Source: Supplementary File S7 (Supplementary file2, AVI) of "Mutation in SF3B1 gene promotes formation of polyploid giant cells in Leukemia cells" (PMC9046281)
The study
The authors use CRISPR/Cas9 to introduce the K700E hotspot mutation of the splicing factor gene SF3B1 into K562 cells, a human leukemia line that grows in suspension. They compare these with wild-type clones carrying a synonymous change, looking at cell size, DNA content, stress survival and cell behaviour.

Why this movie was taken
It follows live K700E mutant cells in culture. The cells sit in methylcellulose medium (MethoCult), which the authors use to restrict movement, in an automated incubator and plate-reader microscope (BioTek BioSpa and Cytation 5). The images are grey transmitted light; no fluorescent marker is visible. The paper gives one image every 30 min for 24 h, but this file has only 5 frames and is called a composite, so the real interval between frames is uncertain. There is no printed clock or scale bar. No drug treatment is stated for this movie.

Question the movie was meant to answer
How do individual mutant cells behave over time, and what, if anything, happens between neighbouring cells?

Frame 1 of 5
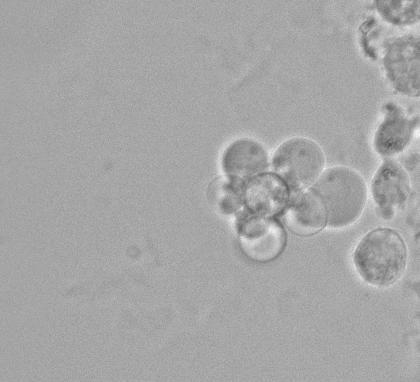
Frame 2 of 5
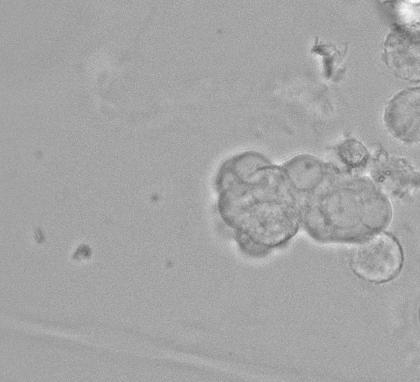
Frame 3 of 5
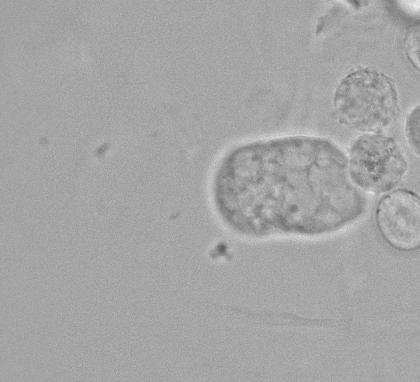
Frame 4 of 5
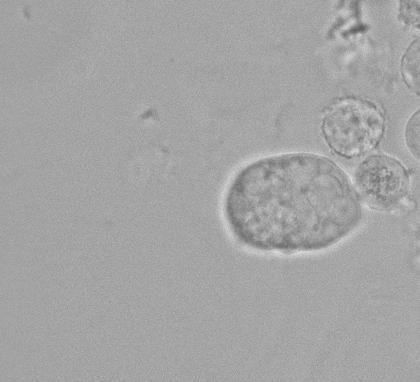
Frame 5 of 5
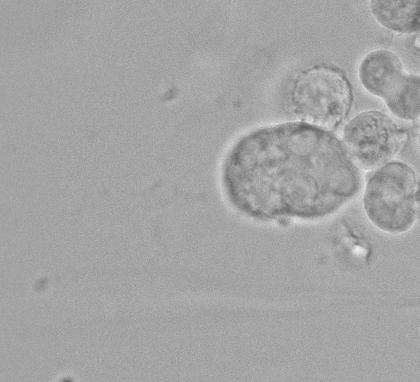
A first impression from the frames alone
A many-sphered cluster becomes one smooth-edged giant instead of breaking up. Seen: separate smooth spheres around a compact granular body give way to two broad packed lobes, then to one oval with a continuous edge. Established: late apoptotic or ruptured blebs fragment or stay swollen, whereas an ordinary bleb retracts within minutes. Inference: either several cells coalesced, or one very large cell blebbed violently and recovered. Both are unusual for K562, which normally live as single spheres. The identity of the cluster between frames is assumed, but the round cell in frames 1 and 2 lies in nearly the same place relative to it, which supports the assumption.

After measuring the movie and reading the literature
A cluster of spheres becomes one giant body
In the one event filmed (1 of 1, five stills), a rosette of unequal spheres becomes one smooth giant leukemia cell body; the authors call it cell fusion, but the stills cannot show fusion, and they fit somewhat better with one giant cell that bulged or tried to divide and rounded up again.

The tests that would settle this come first, because none can be run here: there is no frame before the rosette, no membrane, nuclear or viability label, no reliable interval and no second movie. Everything about cause below is inference from one event.

That event is real. Unequal round profiles around a granular core (frame 1) become two broad lobes with smaller bulges (frame 2), then one oval that persists in 3 of 3 later frames. Outline solidity rises from 0.83 to 0.98 without visible area gain. Frames 1 and 2 probably show the same object: outline and bulges fit better as they lie than in about 97-99% of rotations and mirror images, although I picked the features by hand. The frame 2 to 3 link is weaker.

The authors call this cell fusion in real time. The stills do not establish it: no separate cells are seen meeting. Two of five large spheres are smoother inside than all 15 neighbour positions measured, in all six settings, as expected of a bleb or lobe. But evidence also runs the other way. The other two are as textured as cells and one is borderline; rough volumes rise after frame 1; and a small cell touching the body in frame 2 has no clear counterpart in frame 3. I withdrew my earlier statement that no free cell is taken up. Later, two of three close neighbours stay separate in every frame; the third is out of view in frame 4.

Figure 5B shows one isolated giant that is lobed at 73 h and rounded at 74 h, with 'Failed Cytokinesis??' written in the picture. Figure 5D shows blunt projections on other cells, and Supplementary Figure S6 reads attached spheres as budding. Similar shapes are thus given three meanings in one paper.

The nearest opened precedent is in Hodgkin lines, where fast imaging traced two-nucleus cells to sisters whose furrow regressed. Against a megakaryocyte-like version, megakaryocyte furrows are reported only in the first such cycle. What remains new is the many-lobed form in one mutant K562 body.

I lean to recovery of one giant cell (45%), with fusion close behind (32%). The useful result is modest: the paper's only movie does not show fusion, and it does not exclude it. The full 30-minute series, mixed red and green cells, a nuclear label and blind wild-type counts would decide.

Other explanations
1) Fusion of separate cells (authors' reading), about 32%. For: several spheres are 0.54-1.37 neighbour volumes; 2 of 5 textured like cells; rough volume gain; the small frame 2 cell is unaccounted for. Against: 2 of 5 spheres too smooth for any neighbour measured; no frame before contact and no label; no area gain; 2 of 3 close neighbours stay separate through frames 3-5.
2) Compacted aggregate or cell-in-cell clump with surviving membranes, about 13%. For: curved internal outlines in frames 2-5, which could equally be nuclei or vacuoles. Against: one continuous outer edge.
3) Substitution or wrong frame order in the composite, about 8%. For: 5 frames where about 48 were planned; weak frame 2-3 link. Against: frame 1-2 match, shared position.
4) Apoptotic breakup alone, about 2%: an intact body is seen in 3 of 3 later frames.

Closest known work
Source PMC9046281, opened: same movie, called fusion.
Nearest independent: PMC4416800, opened. Reed-Sternberg cells filmed at 0.5-2.5 min form when a completed furrow regresses while sisters remain bridged (3.2% of 250 KMH2 divisions); under 1% only seem to fuse. Same: round cells of a blood-cancer line seem to merge after failed division. Differs: two sisters, history known.
PMC5432067, opened: cites re-fusion of tethered sister Hodgkin cells (PMC3870723 could not be opened).
PMC11090133, opened: hepatocyte furrow regression; states that megakaryocyte furrows ingress and regress only in the first endomitosis, which counts against a megakaryocyte-like mechanism in an already polyploid cell.
PMC13047055, opened: daughter re-coalescence after chromatin bridges in mouse stem cells.
PMC9957731, opened: giant cells by multipolar endomitosis without cytokinesis; no rosette re-merging in passages read.
PMC6721694, opened: cytokinesis failure and fusion both filmed in heated carcinoma cells; spontaneous pair fusion 0.2-0.4%.
Left as new: only the many-lobed form in one K562 mutant body, with cause untested.

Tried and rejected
Local-SD segmentation merged the body with neighbours, so hand outlines were used. Whole-field phase correlation was driven by moving cells. The claim that three spheres are smoother than all neighbours failed in 3 of 6 settings and is cut to 2 of 5. The claim of a real area fall in frames 3-5 is within outline error. The claims that no free cell is taken up and that all adjacent cells stay separate are withdrawn: one small frame 2 cell is unaccounted for and one neighbour is out of view in frame 4. Volume conservation cannot decide. Searches on reversible giant blebs and on K562 or SF3B1 cytokinesis failure gave no matching leukemia event.

